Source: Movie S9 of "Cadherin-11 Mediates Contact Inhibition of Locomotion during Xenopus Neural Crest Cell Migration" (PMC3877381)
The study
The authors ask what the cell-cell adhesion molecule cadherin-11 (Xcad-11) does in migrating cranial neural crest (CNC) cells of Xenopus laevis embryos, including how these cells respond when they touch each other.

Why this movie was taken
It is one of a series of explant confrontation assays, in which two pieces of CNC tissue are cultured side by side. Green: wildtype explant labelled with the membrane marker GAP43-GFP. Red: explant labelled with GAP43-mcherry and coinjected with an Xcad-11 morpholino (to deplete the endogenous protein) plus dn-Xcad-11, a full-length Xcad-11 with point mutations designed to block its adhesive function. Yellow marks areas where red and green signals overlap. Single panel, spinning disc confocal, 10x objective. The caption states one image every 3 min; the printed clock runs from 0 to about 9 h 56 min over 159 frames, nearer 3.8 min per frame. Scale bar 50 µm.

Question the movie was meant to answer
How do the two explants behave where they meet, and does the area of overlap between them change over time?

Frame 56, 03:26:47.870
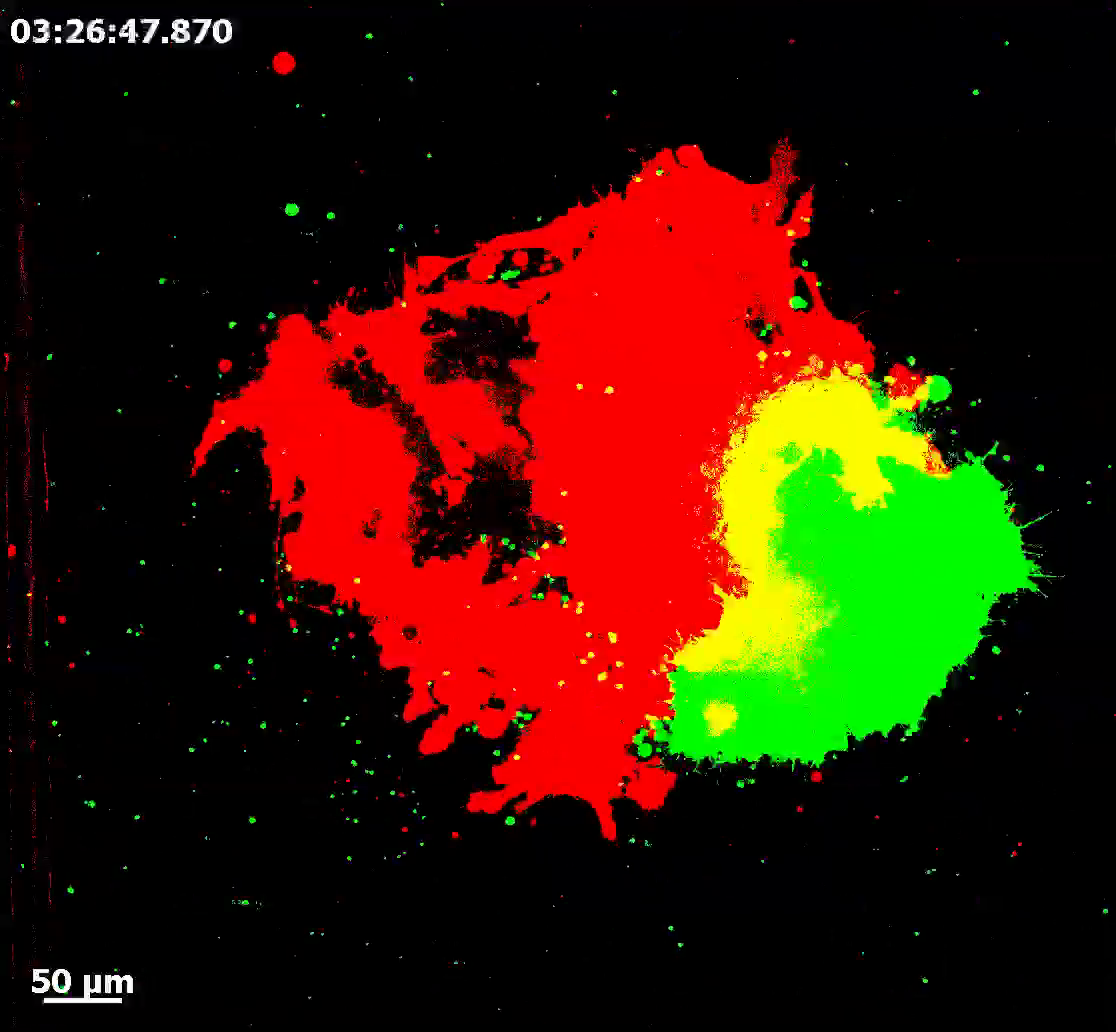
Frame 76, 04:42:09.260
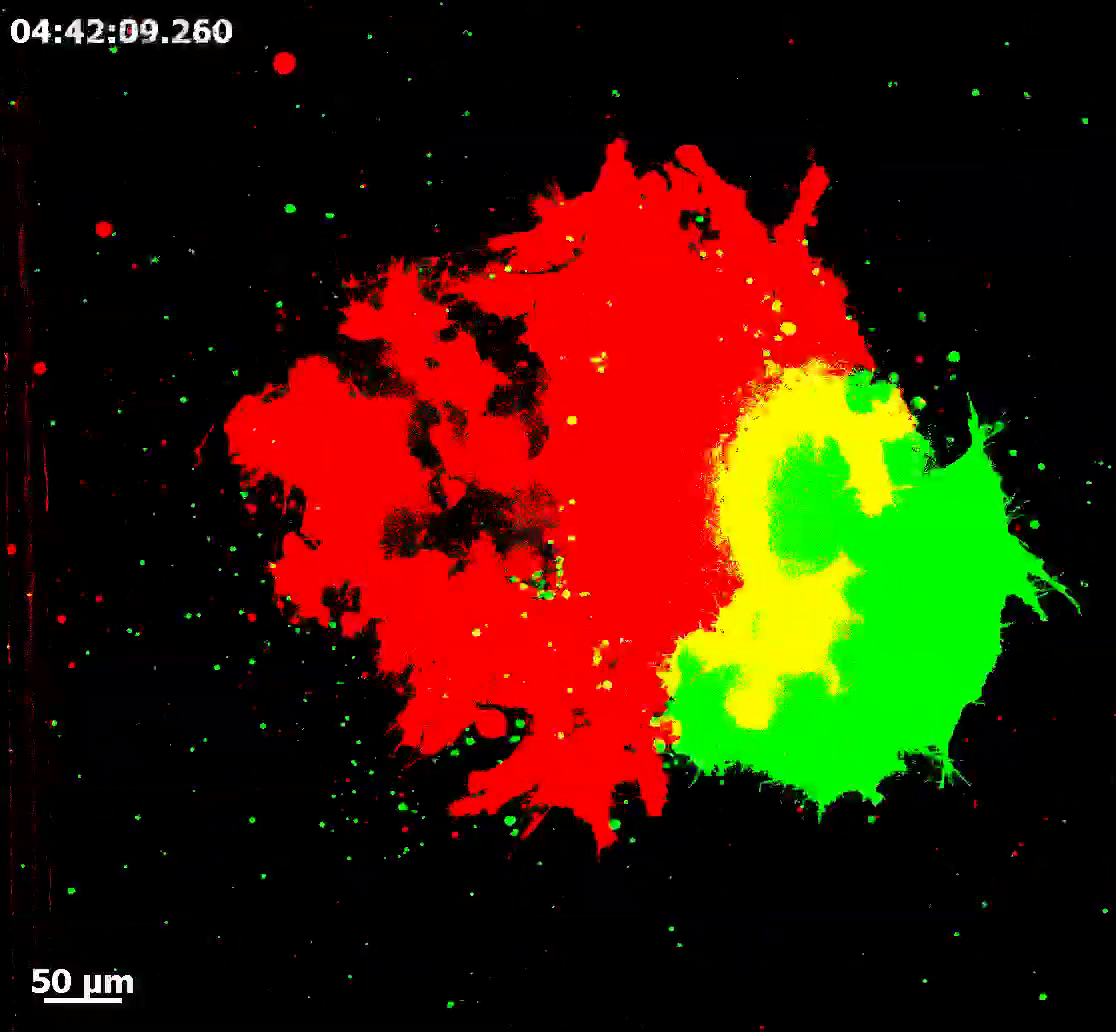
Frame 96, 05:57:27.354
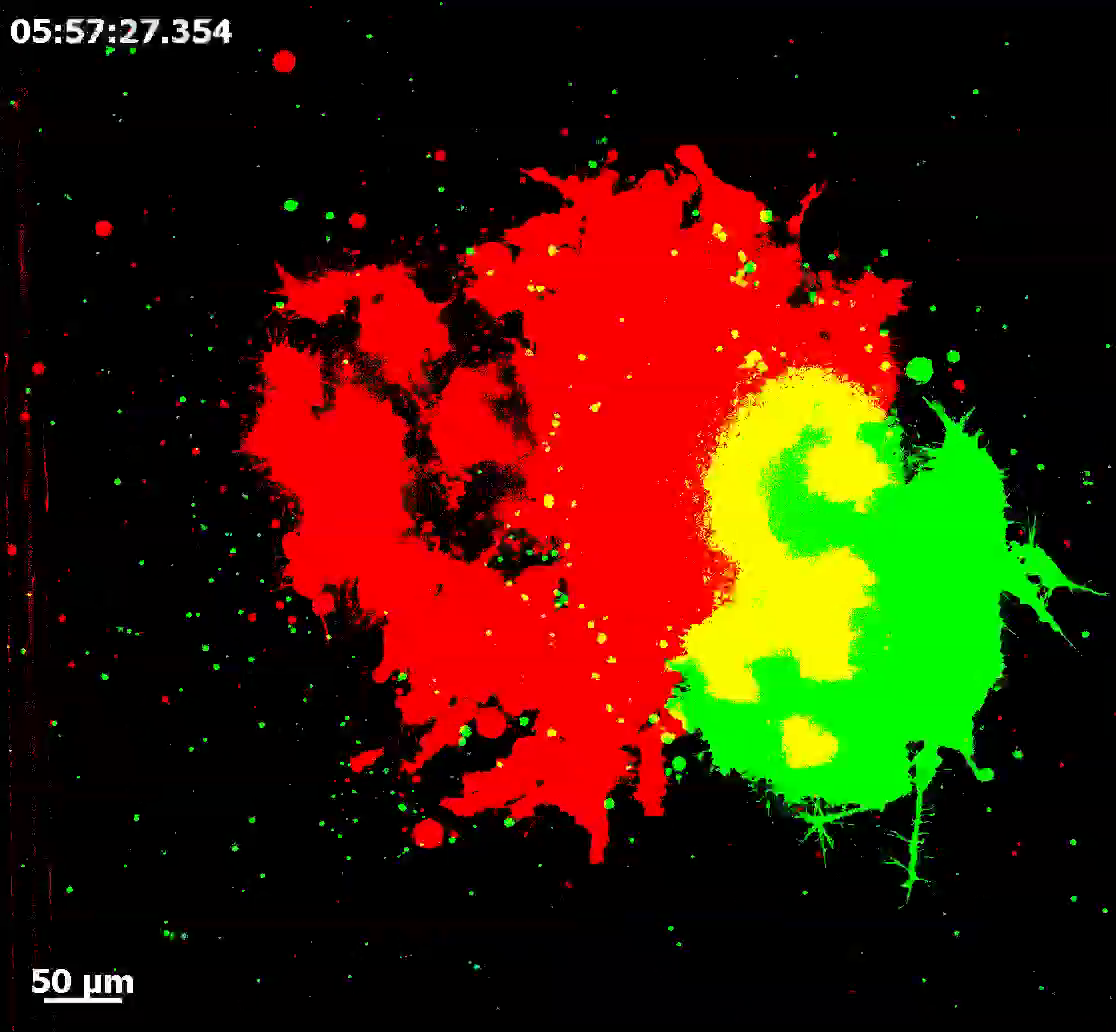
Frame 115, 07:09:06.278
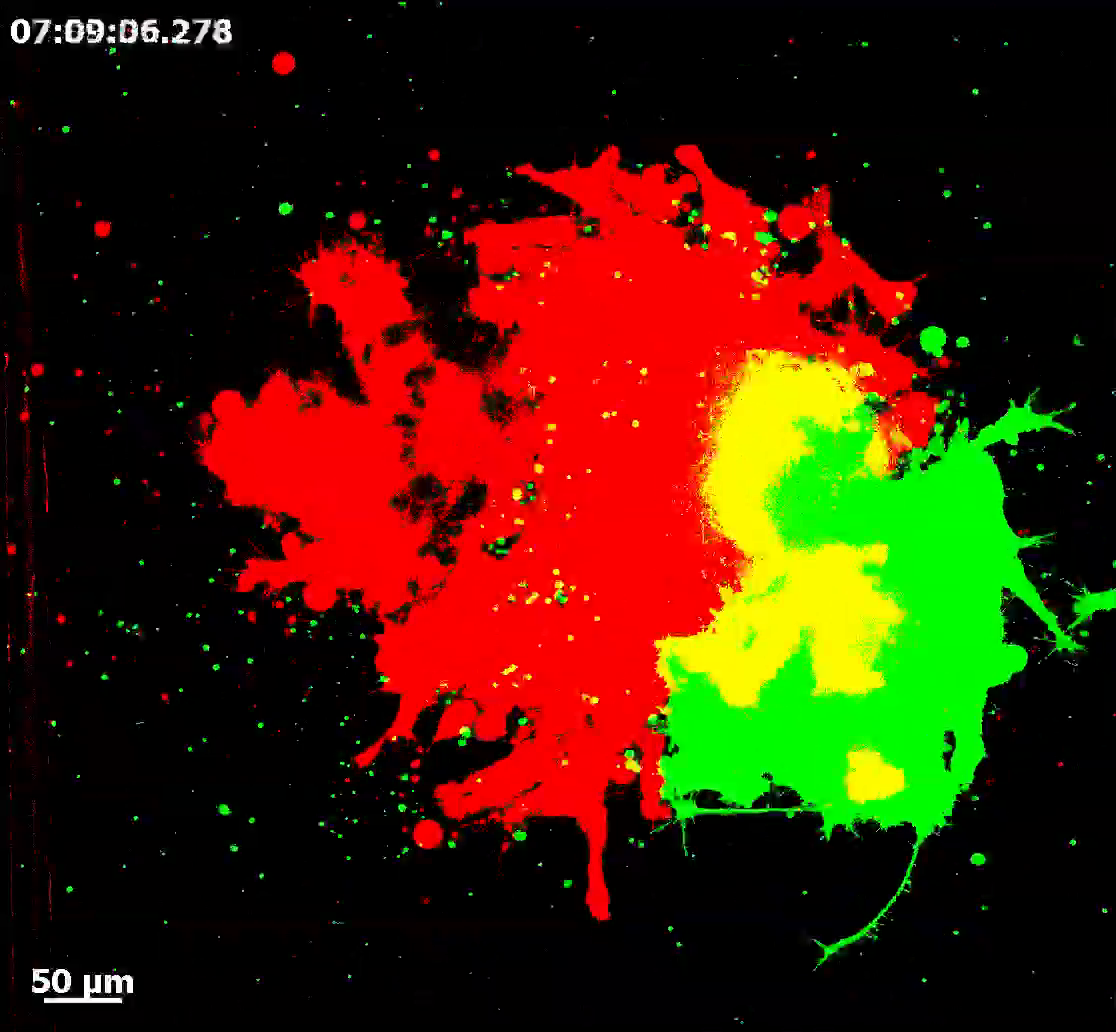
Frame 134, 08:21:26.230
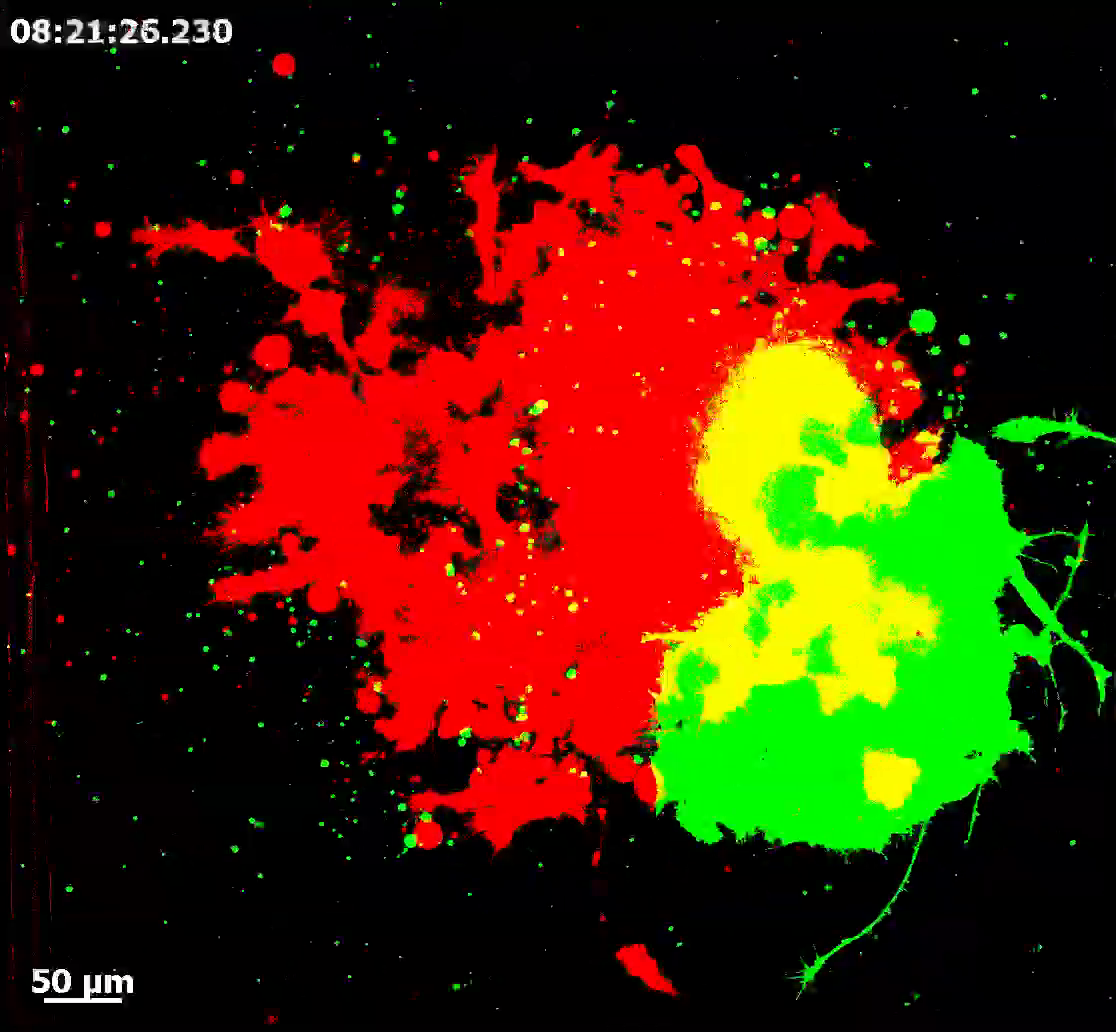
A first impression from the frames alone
One stretch of the border stays sharp for hours next to deeply overlapped tissue. Seen: from about 3 to 8.5 h the outer part of this flank shows wildtype signal directly beside impaired processes, with little or no co-signal, while a few tens of micrometres away overlap reaches about 100 µm. Thin co-signal appears there only briefly. Inference: if adhesion-blocked cells simply could not recognise wildtype cells, this stretch should also mix. The deep zone was in contact from the start and is probably thicker, so much of the overlap could be layering of thick tissue, whereas flat cells meeting on the substrate may still respect a boundary through another contact system. A narrow unresolved gap or sparse impaired cells there could also explain it.

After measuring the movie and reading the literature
A border that looks sharp touches only on-and-off
In one movie of two touching pieces of frog neural crest, the part of the border that looked sharp for hours kept switching between a gap, contact without overlap and overlap, so it does not show that adhesion-blocked cells still respect a boundary.

The causal question cannot be settled here. The tests it needs were not available or not run: depth sections, tissue height, collapse of single cell protrusions, and a matched measure of touching-only border ends in the other movies.

Two neural crest explants meet: wildtype (green) and one with cadherin-11 depleted and replaced by an adhesion-blocked form (red). The first reader saw a stretch of border that stayed sharp for hours beside deeply overlapped tissue.

The contrast is real in this one movie. Over 87 frames the deep zone was overlapped at every sampled position, with a median of 84 µm of red within the first 100 µm of green, against 13 µm at the flank. It holds at three of three thresholds.

The lasting sharp contact is not confirmed. The most common state at the flank was gap in 41 of 87 frames, overlap in 25 and sharp contact in 21 (threshold 100). Sharp contact at any row never exceeded 11 frames, about 41 minutes. At frames 84-92 the edges stood apart with debris between them; when green returned, frames 99-114 were 61% overlapped.

Several measurements go the other way. Gap falls to 34% at a low threshold, where overlap is the largest class. The inner flank stays in contact of some kind for 2 hours or more at that threshold. Sharp contact is the largest class in frames 66-83 and 136-159 at threshold 100. Where the flank touches, about half the samples lack overlap, unlike the deep zone. The flank had touched in places by frame 36 yet stayed shallow an hour count that gave deep rows far more overlap, so younger contact alone does not explain it. No red cell clearly entered across the flank during the window: one clear entry came after and one ambiguous entry before.

I favour an on-and-off, ragged edge contact, at 0.6. Few red cells, thin tissue or debris could cause it; none was tested. A remaining contact response stays possible: green withdrew once after contact, but one event proves little. All five other movies opened have shallow ends, but that measure includes gaps by construction and is weak.

The source paper gives only a bulk overlap index for this condition. Its Figure S3B shows the stretch without comment, and Figure S1 shows why the index cannot register it. N-cadherin, Ptk7 and ephrin-B2 are already linked to this response in opened papers. What is left as new is a description of one uneven border.

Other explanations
(1) A residual contact response (for example N-cadherin, Ptk7 or Eph/ephrin) keeps thin cells apart. SEEN FOR: sharp contact in 28% of samples; green edge withdraws after contact and returns (frames 83-100); no clear flank entry in the window. AGAINST: overlap of 61% in frames 99-114; a red cell admitted at 137-144. Mechanism untested. 0.15.
(2) Deep overlap is layering of thick tissue. FOR: overlap of 2,628 µm2 already at frame 1. AGAINST as sole cause: a patch detached and moved from x777 to x891. No z data. 0.15; may also act with the best explanation.
(3) Saturation or threshold artefact. Shares of gap and overlap move a lot with threshold, but the deep/flank contrast persists at 3 of 3 thresholds. 0.05 as a full explanation.
(4) Debris in the cleft blocks contact. FOR: round bodies seen there. Untested; 0.05 alone.

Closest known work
Nearest opened: PMC3877381, same movie; reports bulk overlap. Also opened in passages: PMC2913244 (N-cadherin block makes NC explants overlap; a second cadherin in this response), PMC5536867 (PDGFRα MO, percent overlap), PMC8431534 (Ptk7, same index), PMC6113226 (TBC1d24/ephrinB2, explant invasion), PMC4786774 (cadherin-11 in substrate adhesion). Abstract only: PMC5550979 (Eph/ephrin repulsion sharpens borders). Left as new: only a description of uneven, on-and-off contact along one border; I saw none in the passages read.

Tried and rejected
Contact age as sufficient cause: weakened by a check and withdrawn as the lead. 'Mostly a gap': withdrawn, since gap is 34-58% by threshold and lower in the inner flank. 'Flank is open to red cells during the window': withdrawn, 0 clear entries. End-tapering as proof: downgraded, built in. Profile rays may run into other overlap regions, so depth values are rough. Weak red hidden in green: median 0-1. Frame jumps: none flagged. First classifier run returned nothing and was rerun. Patch identity: the frame 42-66 patch is not listed after 66.

